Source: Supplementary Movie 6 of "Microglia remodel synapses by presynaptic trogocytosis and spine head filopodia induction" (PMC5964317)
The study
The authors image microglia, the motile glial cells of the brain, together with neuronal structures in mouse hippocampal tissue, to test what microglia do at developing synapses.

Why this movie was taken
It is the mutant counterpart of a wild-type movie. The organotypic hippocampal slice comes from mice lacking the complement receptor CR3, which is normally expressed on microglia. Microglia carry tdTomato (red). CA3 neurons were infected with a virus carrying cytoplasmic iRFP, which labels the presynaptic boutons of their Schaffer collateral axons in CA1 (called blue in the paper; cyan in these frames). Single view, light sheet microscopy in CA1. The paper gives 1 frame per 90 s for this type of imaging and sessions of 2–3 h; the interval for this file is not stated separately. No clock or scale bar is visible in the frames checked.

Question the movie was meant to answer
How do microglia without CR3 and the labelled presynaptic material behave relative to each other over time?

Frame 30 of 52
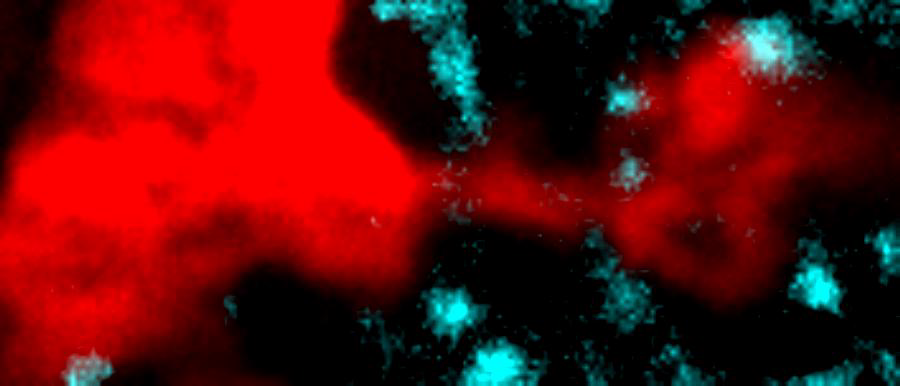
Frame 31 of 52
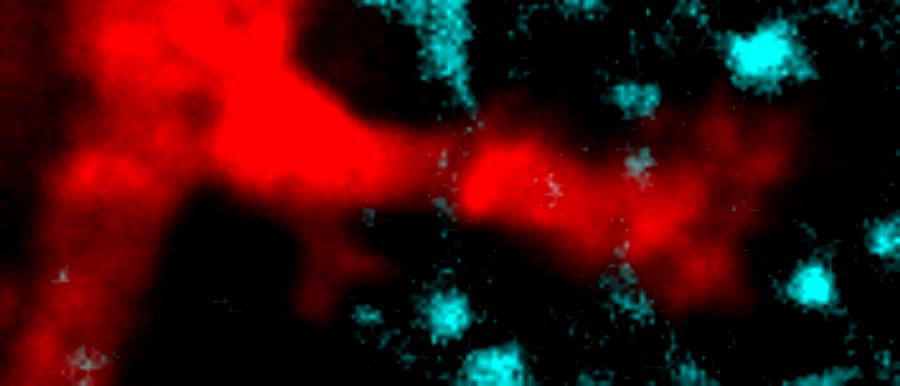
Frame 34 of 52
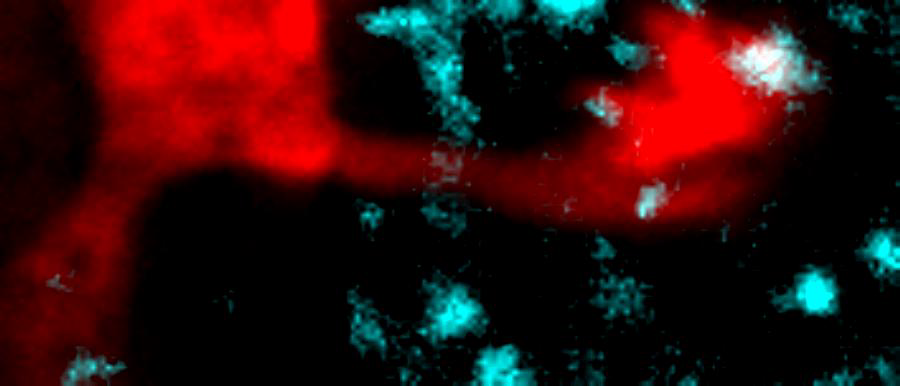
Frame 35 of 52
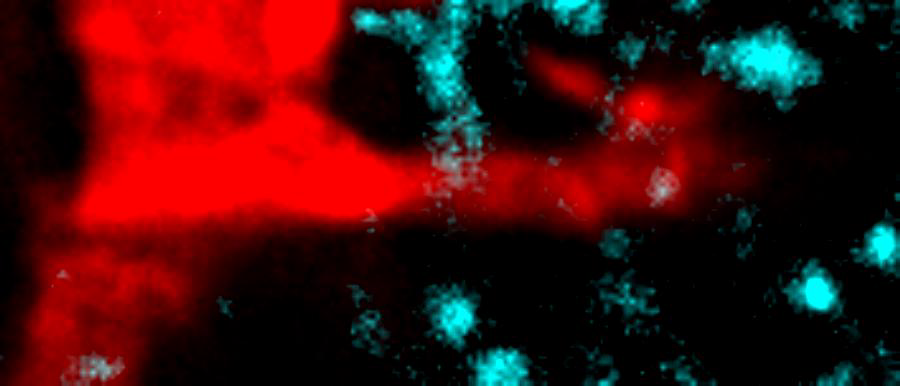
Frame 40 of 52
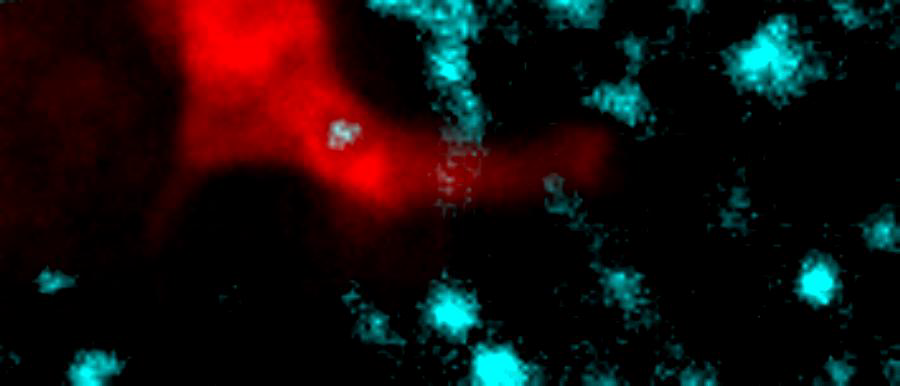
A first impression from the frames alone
The bouton becomes mobile about ten frames before it vanishes, so capture may start earlier than the inferred jump at frame 40. Seen: through frame 29 this bouton stays almost in place. From frame 30 it shifts toward the trunk, then back (31-33), away from its upper partner (34), back slightly (35), and lies at the process edge at 38. Its site is empty and uncovered at 40. Distant boutons hardly move. At frame 33 it stays sharp and bright inside strong tdTomato, where other covered iRFP is usually masked. Inference: it may already have been loosened, adhered to or partly wrapped at frame 30, and carried with the process before inward transport. Capture, dwelling and transport would then be separate steps that do not need CR3. One-sided masking, depth overlap and axonal movement remain possible.

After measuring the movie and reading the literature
Touched bouton shifts before it is taken
In the one event filmed here, a nerve terminal shifts by up to about half a micrometre while a CR3-lacking microglial process lies over it, its label is seen uncovered near the old spot one frame later, and it then disappears from that spot, so the early shift alone does not show early capture.

Two tests that would settle this cannot be run: there is no z-stack to show wrapping or attachment, and no second mutant uptake movie. What follows is one bouton in one event.

The observation holds. The bouton stays near one position for 29 frames (median displacement 5.7 px), then moves 28, 24, 13, 13, 24, 10 and 14 px in frames 30-36, while distant uncovered boutons stay within about 10 px and drift is small. The display dims iRFP under strong tdTomato at all three other places measured, but this bouton keeps its flux while covered, so masking is an unlikely cause.

The movement goes with contact. Up to frame 36, 8 of 9 contact frames exceed every non-contact frame, and a circular-shift test gives 0.028, its minimum. A short contact at frame 17 moved the bouton 20 px, and it was 2 px from baseline one frame later. So displacement does not by itself mark capture. The neighbours are poor support: of five others, three were more displaced with contact and two were not clearly so, and the two largest effects are confounded by masking.

Frame 37 matters most. The process uncovers the site, and iRFP of similar flux to frame 36 lies there (95k against 88k). That area is empty in uncovered frames from 40 onward, so it was not a lasting remnant. At 38 and 39 the signal is compact, displaced and bordered by red on all sides. I infer removal between 37 and 39, before the jump at 40 but not as early as 30. Three results weaken this. The return at 37 is incomplete, 13-20 px from baseline. The streak is patchy, so stretching is not secure. Flux rises to 241k at 39, which also fits a piece taken earlier joining the rest. I give the early-capture reading about 20%.

The single wild-type event shows no clear mobile phase before its sudden displacement, but does show dwelling and later transport, already printed in Fig 4b. CR3 dependence of the early shift is therefore untested.

Fig 5b prints this very event, with the shifted bouton at 1.5' and arrowheads from 10.5', and the paper plots contact time before internalization. Supplementary Fig 4 adds nothing. Left as new is only the measured shift, not mentioned in the passages read and not found in ten limited searches (38 are those run; eight in all).

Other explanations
1. First reader's reading: partly wrapped or bitten from frame 30 (about 20%). For: compact punctum with red in 7-8 of 8 sectors at 30-36; flux at 38-39 above either earlier piece. Against: uncovered iRFP at the site at 37; depth overlap also gives red in every sector. Needs z-stacks.
2. Display masking with depth overlap, no real shift (about 7%). For: covered iRFP dims at 3 of 3 other places measured. Against: target flux and compactness kept.
3. Axonal or tissue motion unrelated to the process (about 8%). For: 12 px at frame 29 before clear contact. Against: uncovered boutons within about 10 px, little drift.
4. Identity: the punctum at 38-39 or 40 may be other material. For: flux 88k, 241k, 85k at 36, 39, 40 and one 269 px step. Against: Fig 5b marks one path with arrowheads, which is the authors' reading, not an independent test. Affects events after 37 only.

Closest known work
Nearest, opened: PMC5964317 (source). Same event, uptake without CR3, contact latency, later trafficking. Left as new: only the measured bouton displacement before uptake in this one event.
PMC7963485 (passages opened): Xenopus live imaging, contacts of minutes to hours and transfer of axonal fluorescence; no bouton tracking in the passages read.
PMC7470825 (passages opened): microglial contact and bouton turnover after photodamage; no displacement before engulfment in the passages read.
PMC3022012 (abstract in search only): macrophages take puncta from B cells after contact, with reversible target shape changes.
PMC9837165 (abstract only): microglial trogocytosis in adult macaque retina, serial sections.

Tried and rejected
Drift (small). Masking as the cause of the target shift (flux kept). Lasting axon remnant at 37 (that area empty at 40-45). Coupling with the upper partner (correlation x 0.11, y -0.11). Following the process (no consistent match, crude registration). Elongation as a specific sign of stretching: weakened, because an uncovered component at frame 19 measures 22.3/8.3 px, possibly merged with a neighbour, and the frame-37 streak breaks up at that threshold. Not used: merged components at frames 5 and 13; wild-type neighbour at 28-41 and donor at 30-32.

